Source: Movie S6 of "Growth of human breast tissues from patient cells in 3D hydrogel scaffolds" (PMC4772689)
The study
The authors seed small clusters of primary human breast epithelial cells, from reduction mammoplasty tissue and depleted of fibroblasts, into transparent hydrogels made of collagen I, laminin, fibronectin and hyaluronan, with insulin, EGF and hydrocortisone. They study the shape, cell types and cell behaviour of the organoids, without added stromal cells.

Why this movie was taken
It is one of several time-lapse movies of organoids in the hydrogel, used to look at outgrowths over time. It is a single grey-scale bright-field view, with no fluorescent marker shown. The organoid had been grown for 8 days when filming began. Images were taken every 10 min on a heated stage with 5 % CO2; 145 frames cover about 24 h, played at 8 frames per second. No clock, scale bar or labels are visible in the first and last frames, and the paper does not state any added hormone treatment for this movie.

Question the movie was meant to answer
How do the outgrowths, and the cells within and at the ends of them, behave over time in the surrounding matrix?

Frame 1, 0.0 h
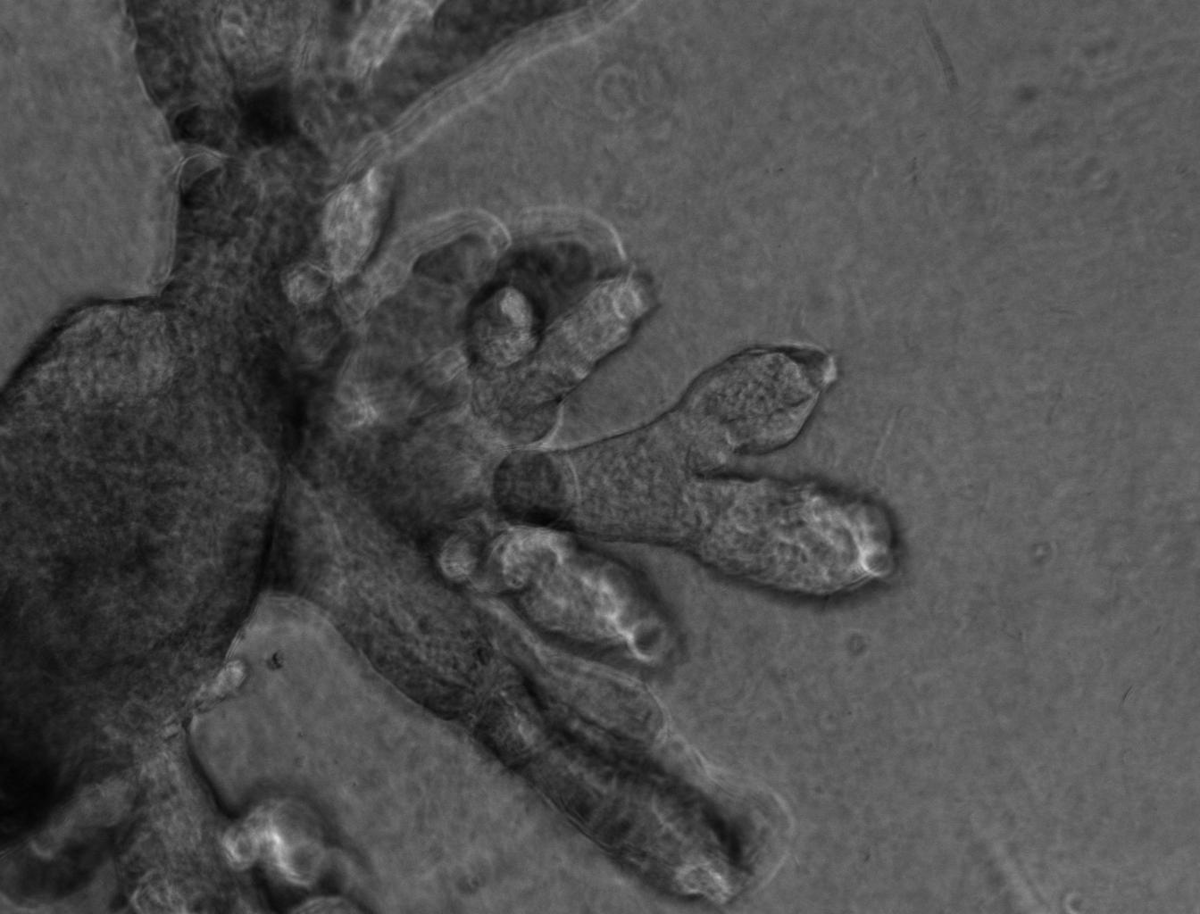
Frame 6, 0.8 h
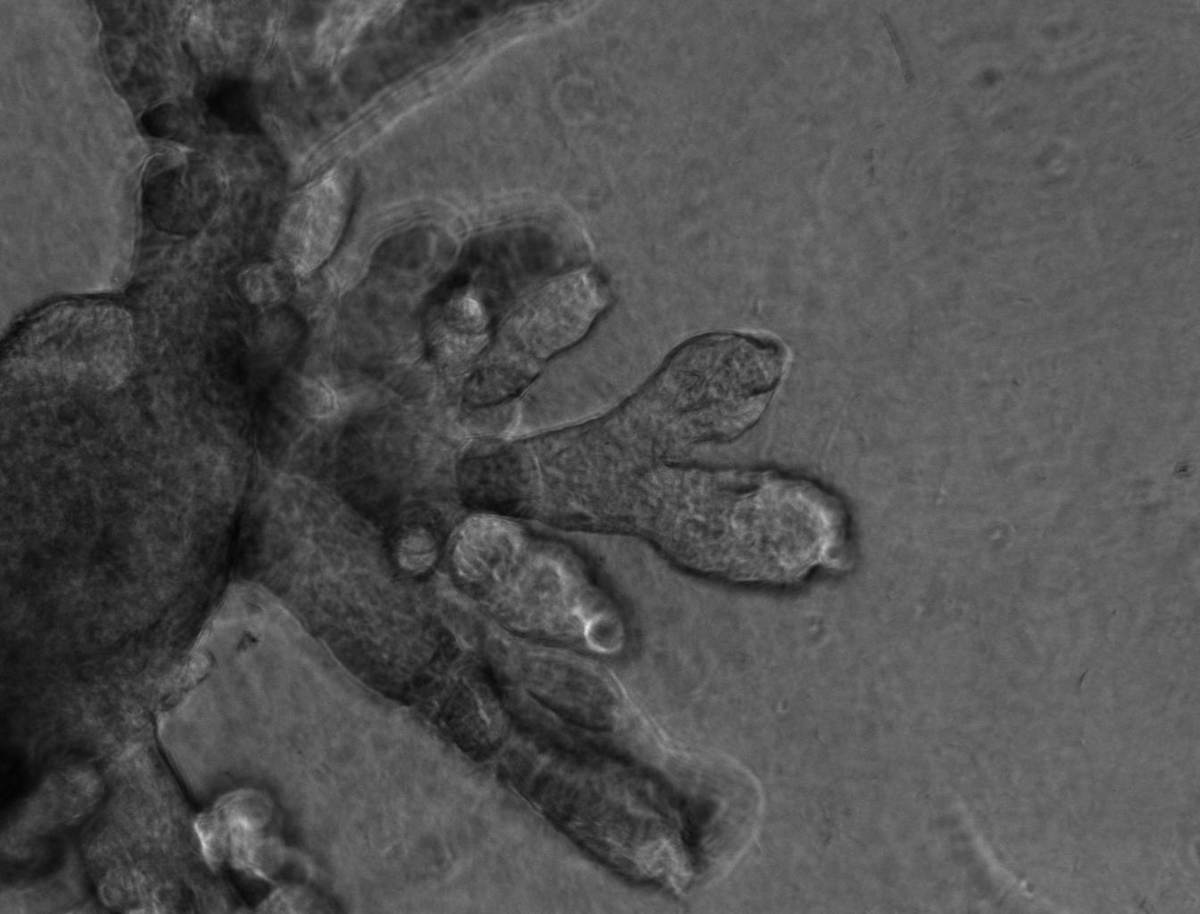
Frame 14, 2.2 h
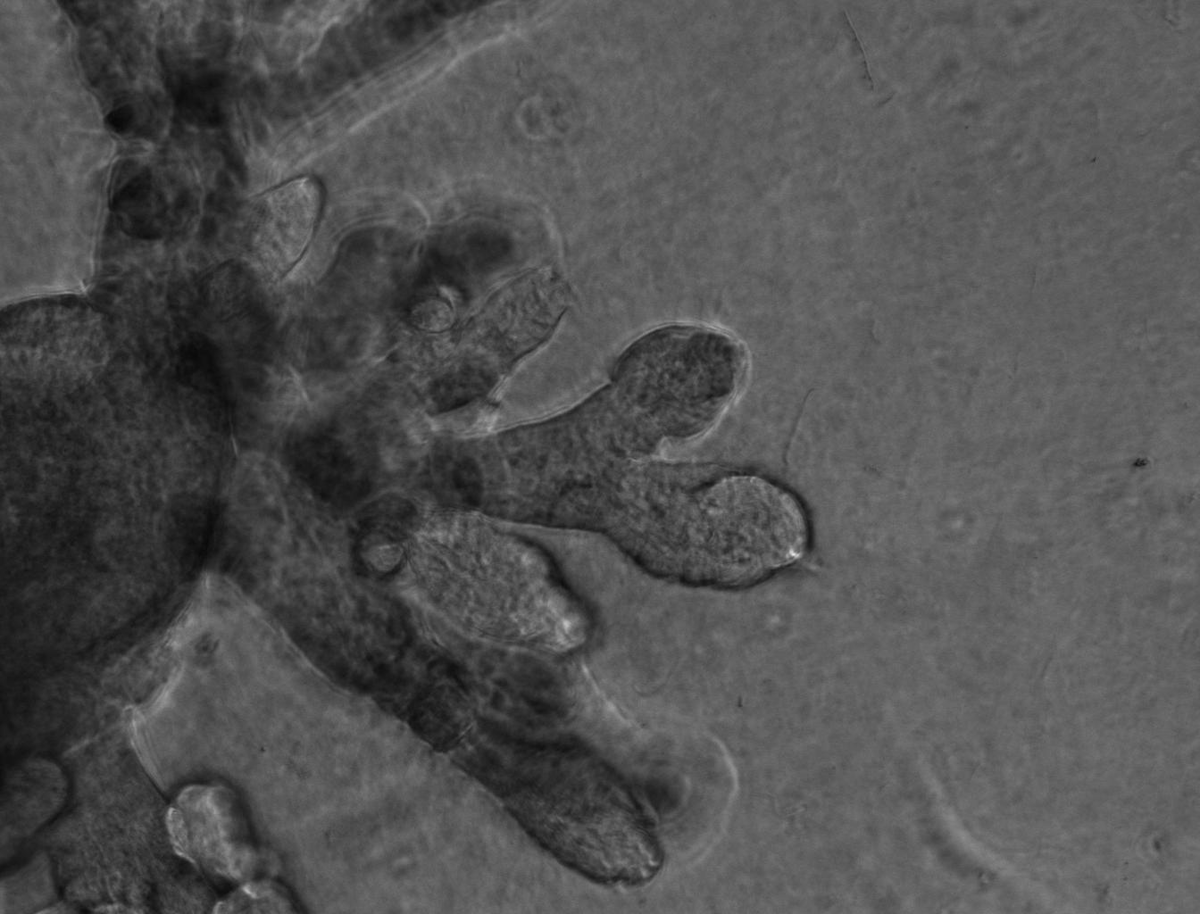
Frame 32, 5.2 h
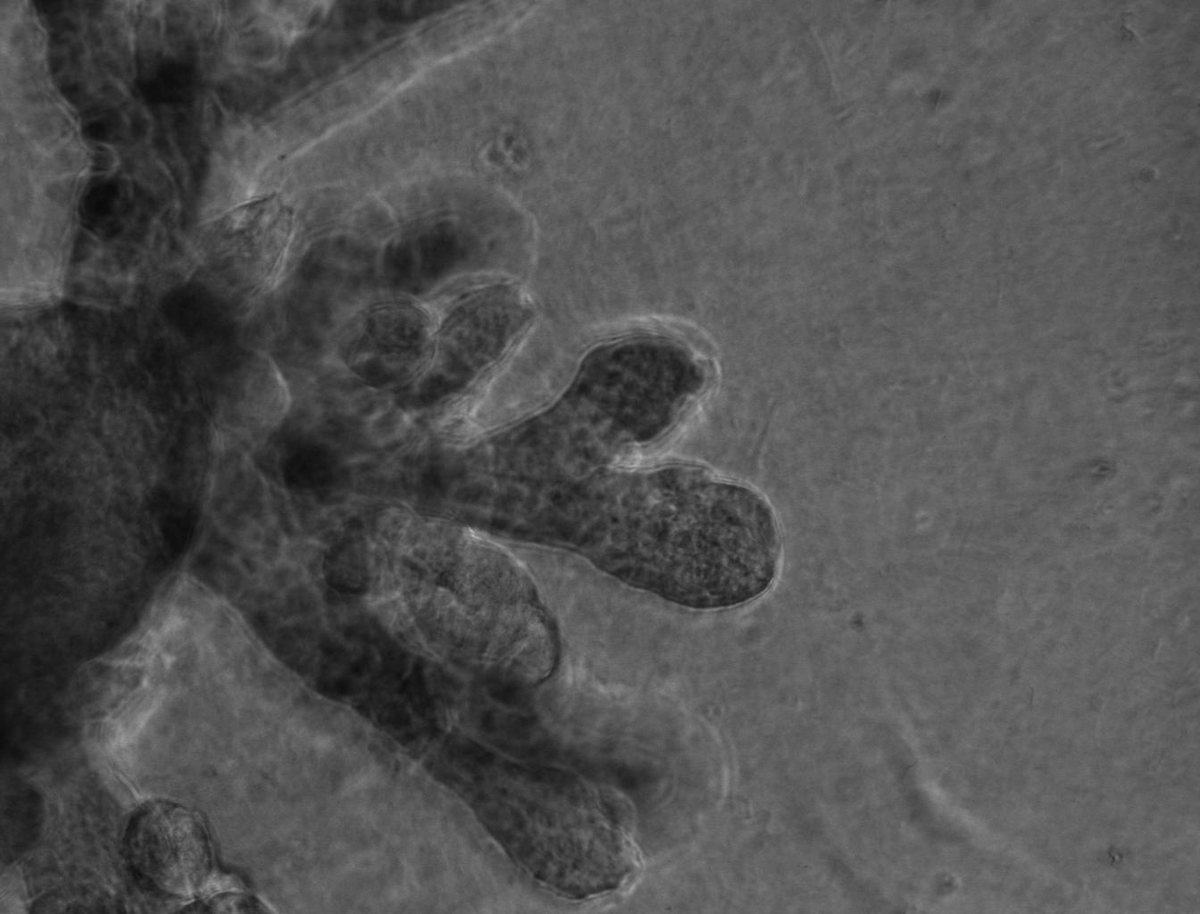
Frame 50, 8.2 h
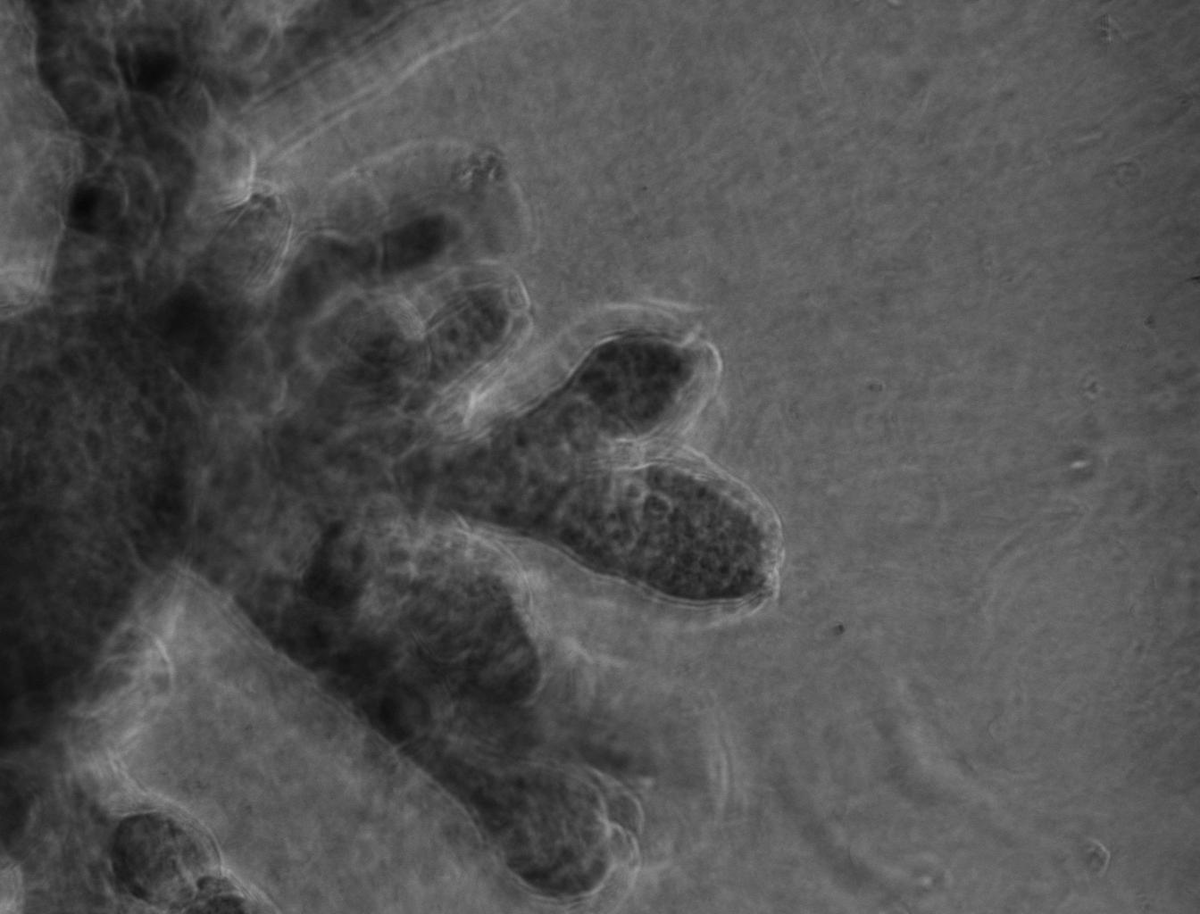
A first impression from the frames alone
The gel window behind the lowest finger widens by about a third while the fork holds its length. Seen in frames (rough contact-sheet readings): the distance from the sharp corner at the finger base to the first round bud on the lower branch grows gradually, by about a quarter by 15.3 h and a third by 24 h. A dark speck in this window also ends farther from the corner, by a roughly similar proportion. The distance from the corner to the fork's lower tip changes by only a few percent. This qualifies my summary's 'steady outside': deformation may be concentrated at branch bases. Inference: the core or branch base may be expanding or flattening, the corner may be deepening, or this part may be tilting into the image plane. Bud identity at 0 h is not certain because it lies at the frame edge.

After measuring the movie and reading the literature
Branch root seems to lengthen; fork does not
In one filmed human breast organoid, the projected gap behind one side branch grows by about a third, mostly in the first 15 hours, while a neighbouring forked branch keeps its length; one focal plane cannot tell true lengthening from a slow tilt.

The deciding test, depth over time, cannot be run on this single-plane movie, and the substitute test for tilt proved too weak to decide: a planted 50 px stretch was scarcely detected. What follows is one window in one organoid.

The organoid sits in a set, detached collagen-based gel. Behind the lowest finger lies a gel window bounded by the core and a bud-bearing lower branch. From the corner at the finger base to the rim of the branch's first bud, the projected distance goes from 213 px to 279 px at 15.3 h and 290 px at 23.7 h (+31 %, +36 %), while the fork's segments change by about 4 % or less. Two refocus steps alter the distance by about 3 px, so focus alone does not make it. The first reader's gradual rise needs correcting: nearly nine tenths is in place by 15.3 h. Automatic tracking shows a smaller rise up to frame 50 than the eye does, so the early course is less sure than the comparison of sharp frames 1, 93 and 143. The speck's shift from the corner is nearly complete by frame 20, as the rounded corner sharpens.

The length appears between the notch where the branch leaves the core and its first bud (84, 127, 148 px). A bud on the other flank moves outward too, so one migrating bud is unlikely. The spacing between first and second buds also grows, and the core neck shortens by 10 %, which speaks against both a purely basal change and an expanding core.

S2, S3 and S5 prove to be a neighbouring field of this same organoid. In S5 one of two trunk segments lengthens by about 30 % and then stops; the one next to the core does not. There is no independent repeat.

Stalk lengthening is slightly preferred. The segments change unevenly, and a pure tilt would need about 33-39 degrees, which is large inside set gel. Yet 13 landmarks fit a rigid body almost to pick error, the motion lies along one image axis, and the focus order of bud and fork tip changes. Brightness and sharpness disagree about depth. No cause of lengthening was tested, and gel stretch is unshown.

The paper uses this movie only for leader-cell reorientation of the fork, and its growth series carry no core-to-bud lengths. Stalk cell movement and growth throughout closely similar organoids are already known. If true, this is a modest new case of known growth behaviour.

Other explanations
1. Slow tilt changing projected lengths: about 40 % as the main cause. For: three views and 13 landmarks fit one rigid body to 5.7 px rms (6.5 corrected, against about 5 expected); residual motion is nearly all along image y; best-focus order of bud and fork tip changes: f17/15, then 98/106, 118/124, 137/at least 142; it explains the shorter neck. Against: the rotation needed is about 33-39 degrees; when the relation is fitted without the lower-branch buds, it misses bud rim by 18-27 px, bud centre by 9-14 and flank bud by 6-7, with 3-4 px for the fitted points; bud/tip brightness order hardly changes (gap 9 then 10 frames), in conflict with sharpness. The planted-stretch control shows that the good rigid fit is not proof of tilt.
2. Focus artefact alone: about 5 %. Two refocus pairs change by about 3 px; f1 and f93 have similar sharpness (21.5, 25.9).
3. Mistaken bud identity: about 3 %. Frames 60-92 are a weak link.
4. Gel swelling or relaxation as main cause: about 2 %. Uniform strain is excluded by fork and neck; local strain is untested.

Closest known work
Nearest opened: PMC8115695 (passages). Human mammary organoids in floating collagen elongate branches on days 7-9, stalk cells move collectively, dividing cells occur throughout the organoid, stalk intercalation is cited as a support for elongation, and matrix strain is strong at tips and absent at branch sides. Same: tissue, stage, compliant collagen. Differs: no core-to-side-bud length in the passages read; new branches there form by bifurcation and not side branching. Left as new, if real: uneven lengthening of one side-budded stalk while a neighbour fork holds its length.
PMC10903482 (opened, passages): back-and-forth migration, unsynchronised between branches of one organoid. Differs: cell flow, not segment length.
PMC10300433 (abstract only): embryonic mouse gland, lagging cells flow into the trailing duct during elongation. Differs: species and stage.
PMC4582177 (abstract only): adherent or floating collagen, contractile branches.

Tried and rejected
- Frame-to-frame correlation tracking: slid in blur and at refocus; it also showed a smaller early rise than by eye, stated above.
- In-plane rigid and affine fits: poor (26-28 and 22-25 px rms for f1-93 and f1-143).
- Rigid 3D fit: fits nearly to pick error, but the planted-stretch control shows low power; not used to decide.
- Depth from bud and tip brightness, speck blur and sharpness: the proxies disagree; no depth claim.
- Core expansion: rejected, neck shortens 10 %. Uniform gel swelling: rejected, fork and neck do not lengthen.
- Local gel strain map: not made; only one speck was matched between f1 and f93.

